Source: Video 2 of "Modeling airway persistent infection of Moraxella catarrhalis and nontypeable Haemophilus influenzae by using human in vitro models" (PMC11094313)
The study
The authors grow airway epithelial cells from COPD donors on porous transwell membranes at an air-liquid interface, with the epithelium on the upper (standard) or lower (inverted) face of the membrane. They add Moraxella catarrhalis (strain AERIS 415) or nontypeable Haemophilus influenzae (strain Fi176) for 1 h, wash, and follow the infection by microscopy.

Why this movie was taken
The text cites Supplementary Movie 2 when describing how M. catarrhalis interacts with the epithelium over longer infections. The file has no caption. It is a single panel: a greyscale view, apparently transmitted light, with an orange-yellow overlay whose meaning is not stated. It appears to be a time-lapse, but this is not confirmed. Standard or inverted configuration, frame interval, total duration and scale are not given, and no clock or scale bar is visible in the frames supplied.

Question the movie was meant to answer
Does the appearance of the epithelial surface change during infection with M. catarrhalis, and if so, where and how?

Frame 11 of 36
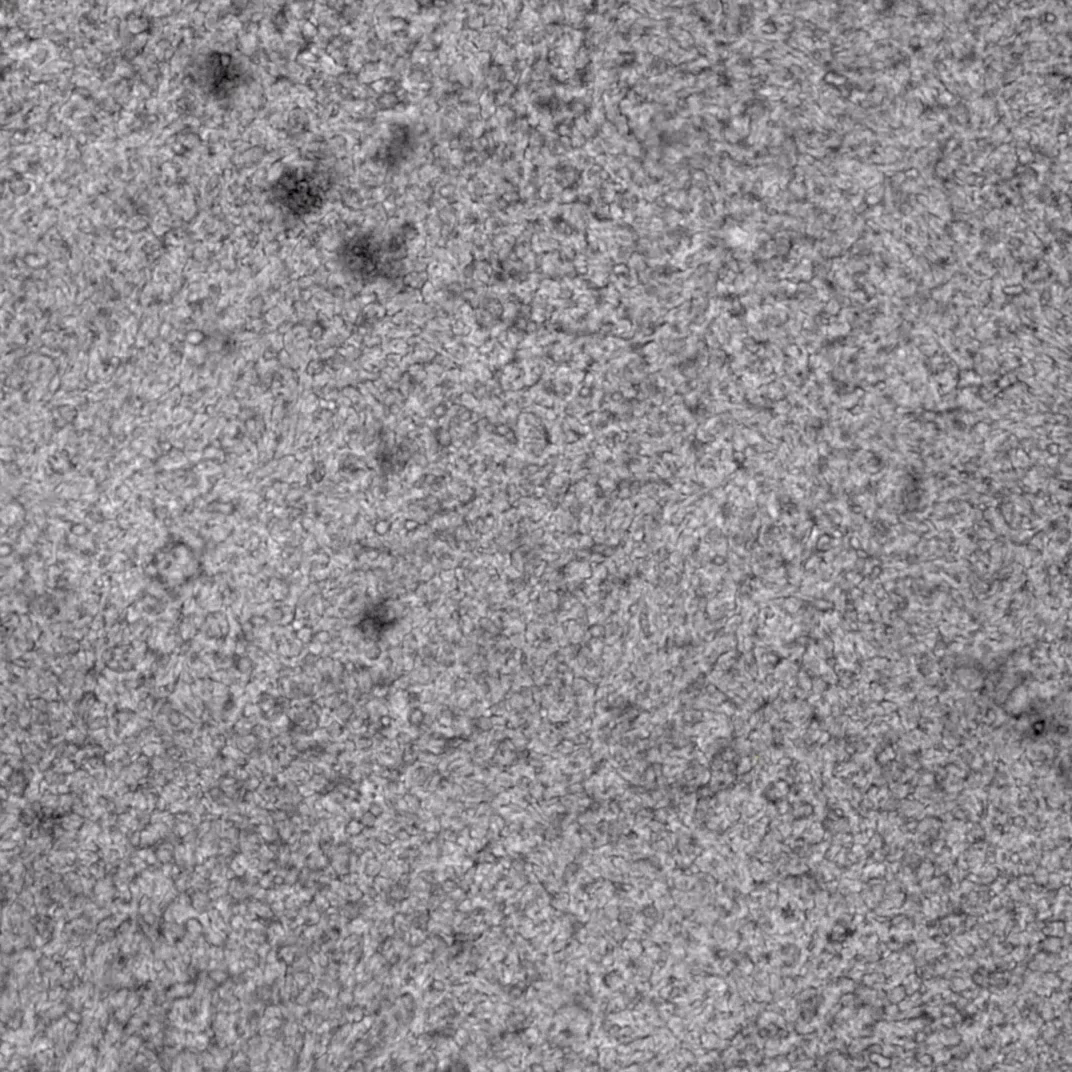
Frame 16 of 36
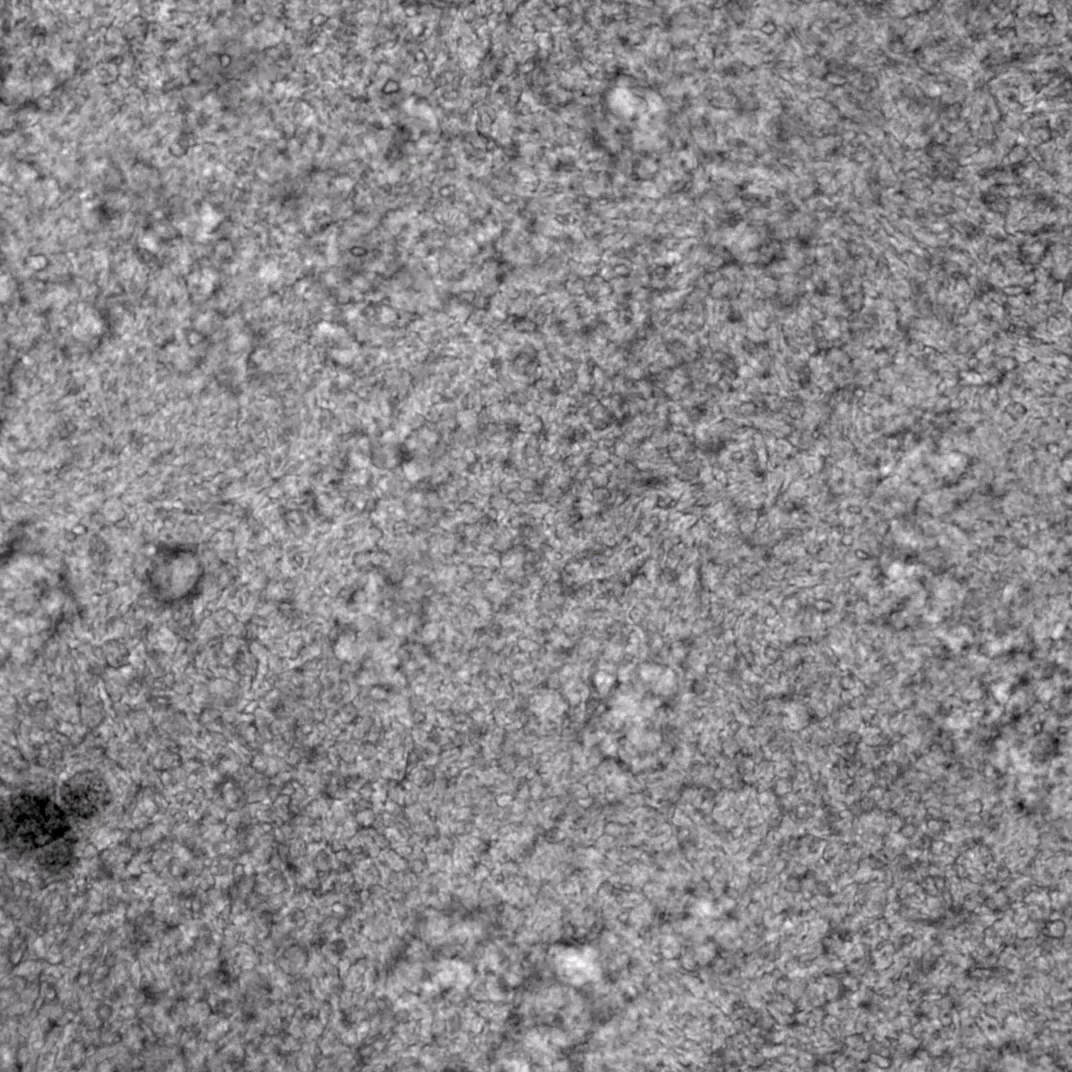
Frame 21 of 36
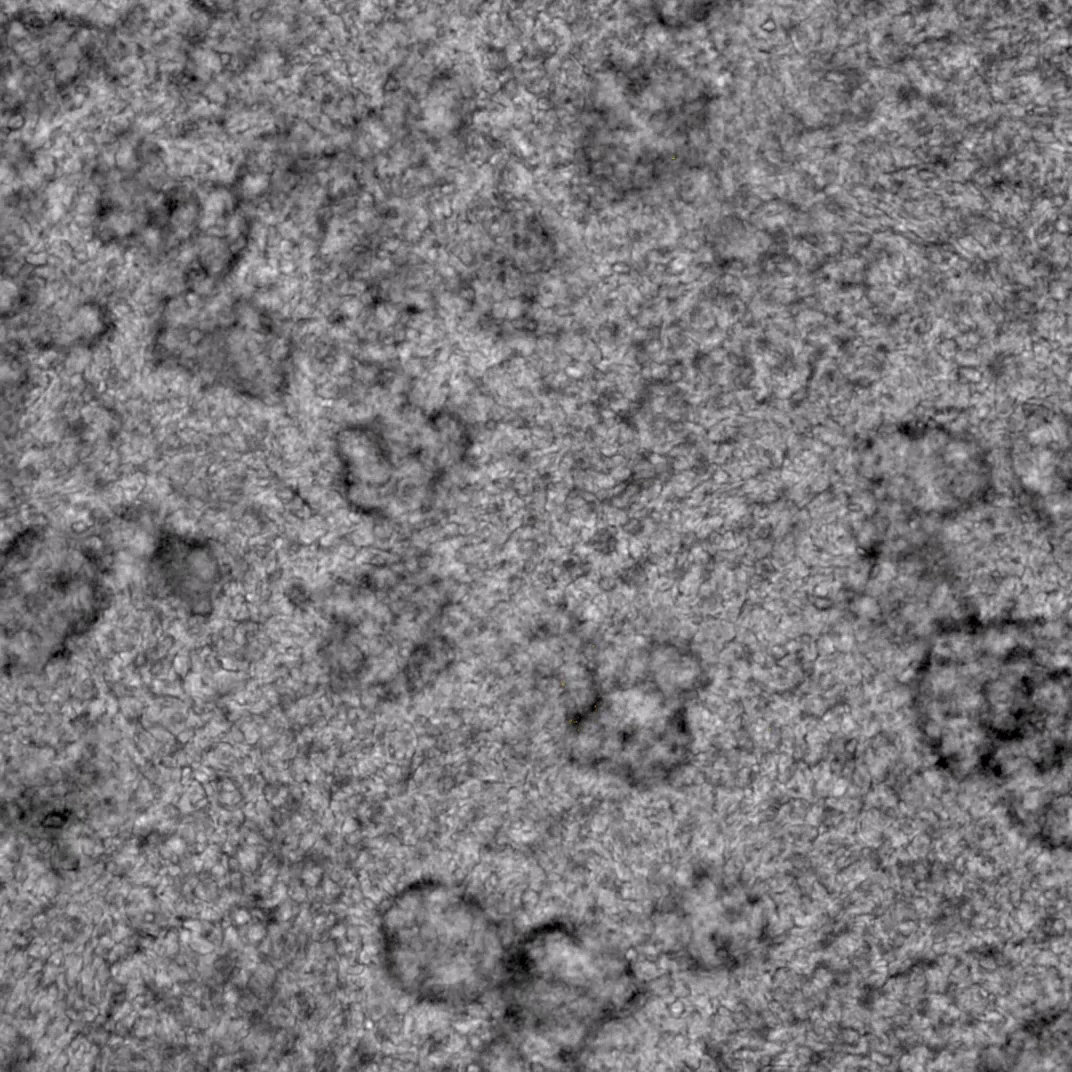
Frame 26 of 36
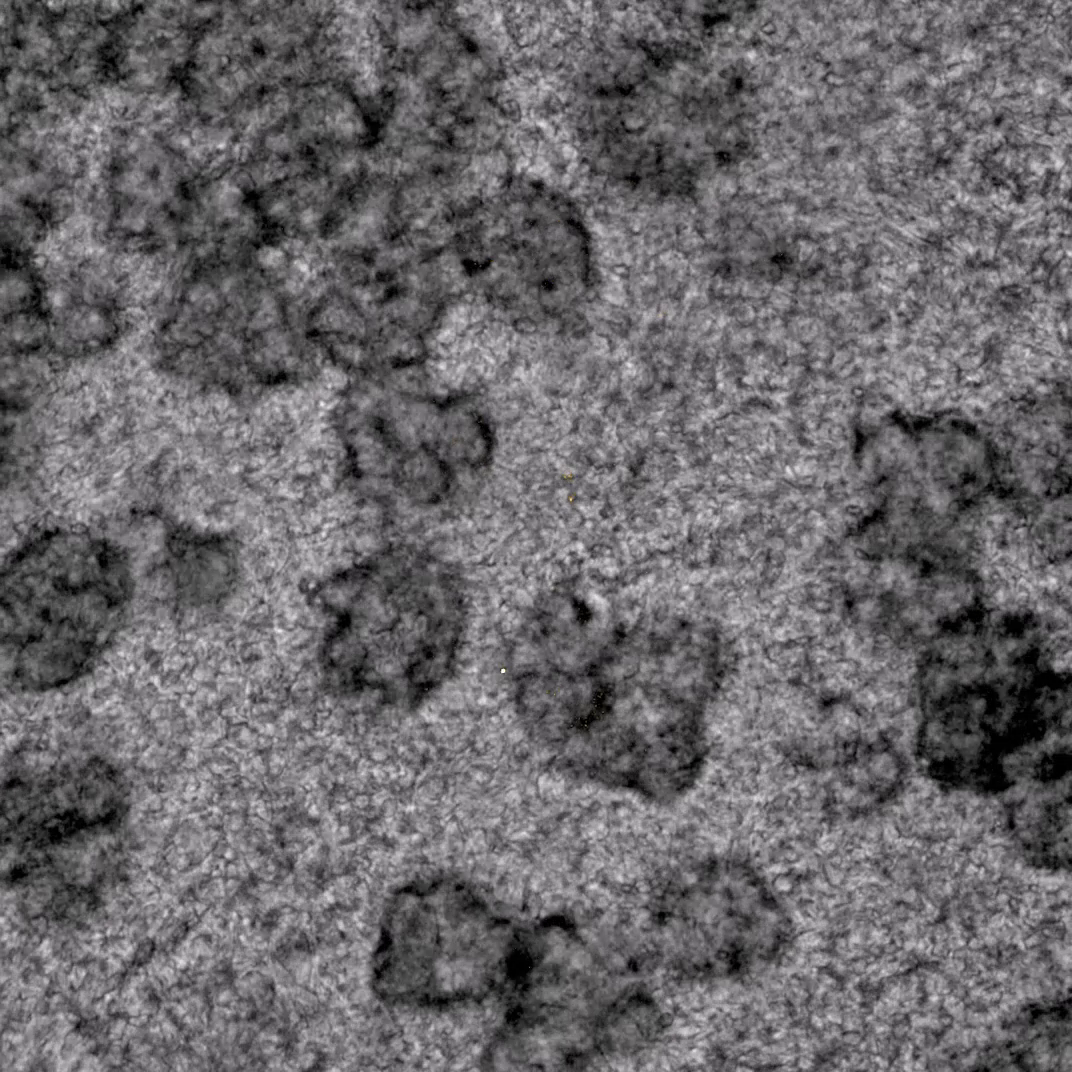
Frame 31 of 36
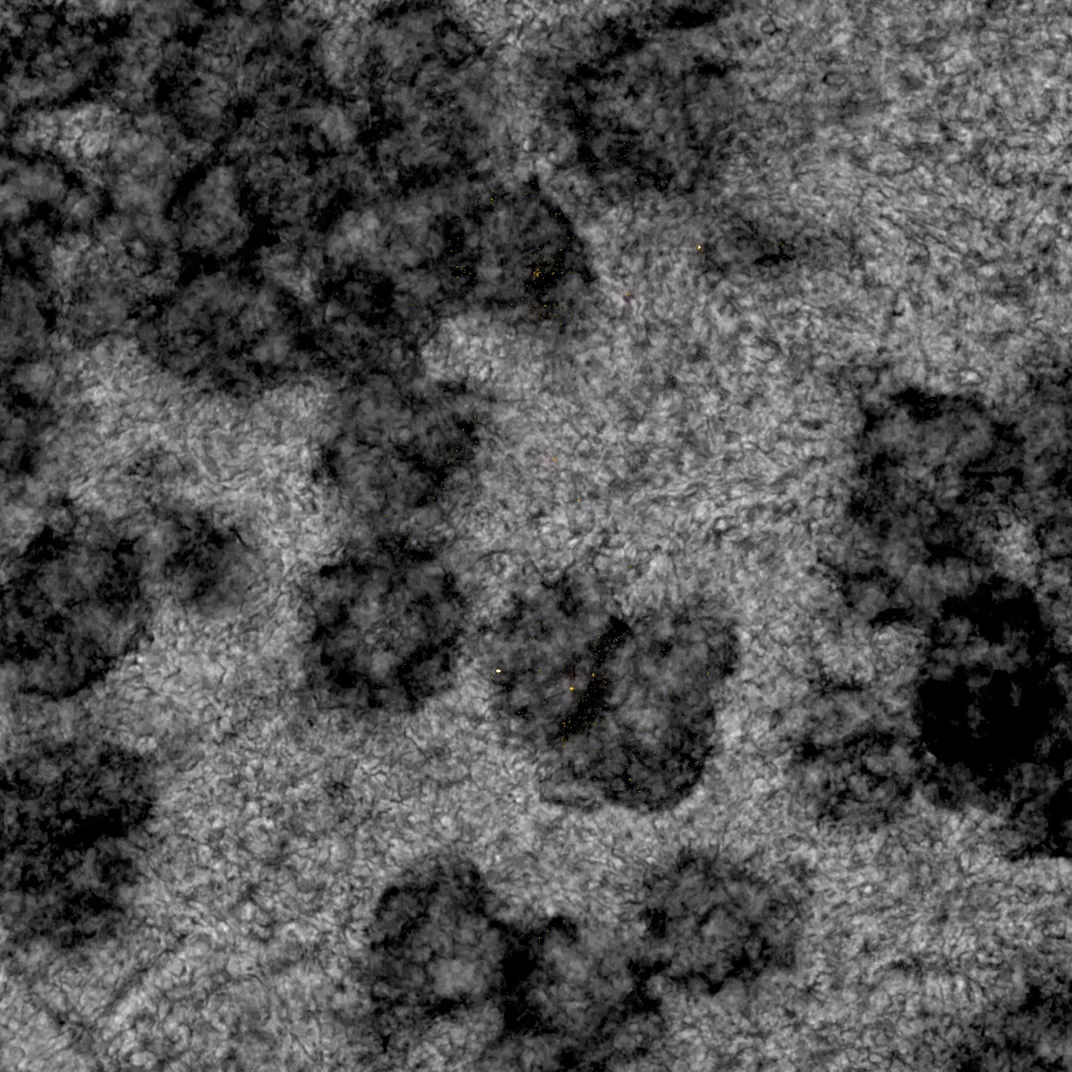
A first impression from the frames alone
Each site seems to run the same sequence (dark spot, pale cluster, dark rim, dark patch), so the 'cleared' foci may never have left. Seen: the focus near the right edge is dark in frames 10-13, a pale cluster on the same spot in frames 14-16, a rimmed patch by about frames 18-21 and a dark patch from about frame 25. The upper focus that Note 2 judged 'detached or swept off' between frames 10 and 11 has a bright body beside it in frames 13-16, and the upper patch later forms around that place. Foci left of centre and low in the field also return as patches centred on them. New rims are already about twice the width of the old foci, so something probably kept enlarging during the faint interval. Inference: a growing mound or colony may first absorb or scatter light, then act like a weak lens and pass through a contrast null or reversal, then become opaque. That would mean persistence and hidden growth rather than clearance and regrowth. This argues against the earlier detachment reading.

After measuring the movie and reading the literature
Dark infection spots fade, then return larger
In one film of Moraxella infecting a lab-grown airway lining, twelve small dark spots faded within about one to three frames and dark patches covered 11 of the 12 places ten or so frames later, which fits bacteria that stayed and kept growing, although nothing in the film measures the bacteria during the fade.

What is missing comes first. The movie has no bacterial channel during the fade, depth, liquid marker, clock, scale, control or repeat. Whether bacteria remained, and why contrast was lost, cannot be tested directly.

The fade and return are real. Twelve dark foci lose contrast between frames 10 and 18. The largest single frame carries 53-92% of the early recovery, so the fade takes one to three frames. Dark patches later cover 11 of 12 sites by frame 24, and sites lie deep inside patches (40 vs 8 px for shifted patterns, P=0.0004). This holds when the crowded upper group counts once (7 of 8, P=0.011) or is left out (6 of 7, P=0.021). The reader's refutation test, chance placement, is therefore answered. Regrowth from a residue would return on site too, so this does not by itself prove persistence.

The shared sequence is not confirmed. Only 1 of 12 cores becomes pale beyond 2 SD. Pale granules lie beside or around old cores; one site fades only partly, a ring follows another order, and some patches have no dark precursor.

On cause, a simple absolute threshold reached by each colony fits poorly: dark area at the fade varies 18-fold. The surroundings brighten at the step in 11 of 12 foci, compared with distant points in the same frame. This could be a change in surface conditions or the loss of each focus's own wide halo. Neighbours seemed to fade together (P=0.007), but this depends on the upper group: P=0.19 with eight sites, 0.12 with seven. A regional trigger is therefore only suggested. Fine texture does not drop with the fades (0 of 12) and far regions change little, which speaks against whole-field defocus.

I judge persistence likely (75-80%), from weak dark cores that remain at three sites, partial fading at one, and larger patches that re-form in place. Liquid covering bulging aggregates is my leading cause at about 30%. Fixed aggregates protrude and infected standard models lose barrier resistance, but no liquid was seen. A growth-driven contrast null, emergence from the tissue, focus change and clearance with regrowth stay open.

The paper cites this movie only for biofilm-like structures. Figs. 2 and 4 and S5-S7 show fixed states. The nearest opened paper, PMC13251385, reads loss of brightfield contrast as dispersal in wells. The fade and return of foci on an infected epithelium was not found in print in my searches.

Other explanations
1. Growth-driven lens or contrast null in each colony (first reader), about 20-25%; implies persistence. For: 11/12 sites return; the neighbour test no longer excludes site-by-site timing. Against: 18-fold range of area at the step, and real core reversal in only 1/12.
2. Bursting or emergence of an intraepithelial community followed by surface spread, about 15%; implies persistence. For: the paper describes confinement then emergence, S5C shows an intracellular community, and granular pale material spreads. Against: several separated foci fade at the same frame. Not testable without depth.
3. Focus or stage-height drift, about 10%; implies persistence. For: rings around most foci lose 5-15% fine texture around frames 12-14. Against: far controls change only about 2-4% and 0/12 steps show extra loss; steps spread over frames 10-18; L darkens to frame 17 while F, G, I and K fade at 12; fixed debris stays recognisable.
4. Detachment or clearance, then regrowth from residue, about 20%. For: fast loss at 12/12, and regrowth from residue at the same place would also return on site, so the return test does not separate it. Against: weak dark cores left at C, D, E, partial fade at L, larger re-formed patches, brightening of the surroundings.

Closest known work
Nearest opened: PMC13251385 (passages), label-free brightfield time-lapse of microcolony biofilms. Same: colonies darken by scattering and can lose signal over time. Differs: wells without epithelium or air interface; loss is read as dispersal; focal position and planktonic cells are named error sources. Left as new: 12 foci on an infected epithelium that fade and whose sites are dark again in 11/12.
PMC11094313 (source, opened): intraepithelial growth, emergence and large biofilm-like structures in fixed samples; no fading.
PMC9317764 (passages): dark brightfield edge of a drop from meniscus refraction; physics only.
PMC11895474 (passages): P. aeruginosa apical aggregates on ALI; no such fading found.
PMC9886879 (word search): M. catarrhalis on ALI; no match for aggregates or time-lapse.
PMC4763285 (passages): microcolony time-lapse; no reversal found.
PMC4208374 (abstract opening only): planar-to-bulk microcolony transition, an untested lead for rival 1.

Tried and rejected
Shared pale reversal: 1/12 cores. Regional synchrony as proof: not robust, P=0.19 with 8 and P=0.12 with 7 independent sites. Single travelling front: rho=-0.63 with x (P=0.03), none with y (P=0.50), not claimed. Fade time against onset: rho=-0.26, P=0.41; later-fading foci are darker and larger (rho=-0.76 and 0.64), expected if they simply grow longer. Whole-field texture loss: not seen in far controls, so my earlier idea of a field-wide change is dropped. Texture-radius growth: 17% false positives. Focus series: Video_1 is one; in Video_2 the background spectrum shows no focus sweep and debris persists, so time-lapse is favoured, not proven. Repeated frames: none. Orange pixels: too few before frame 25 to track biomass.

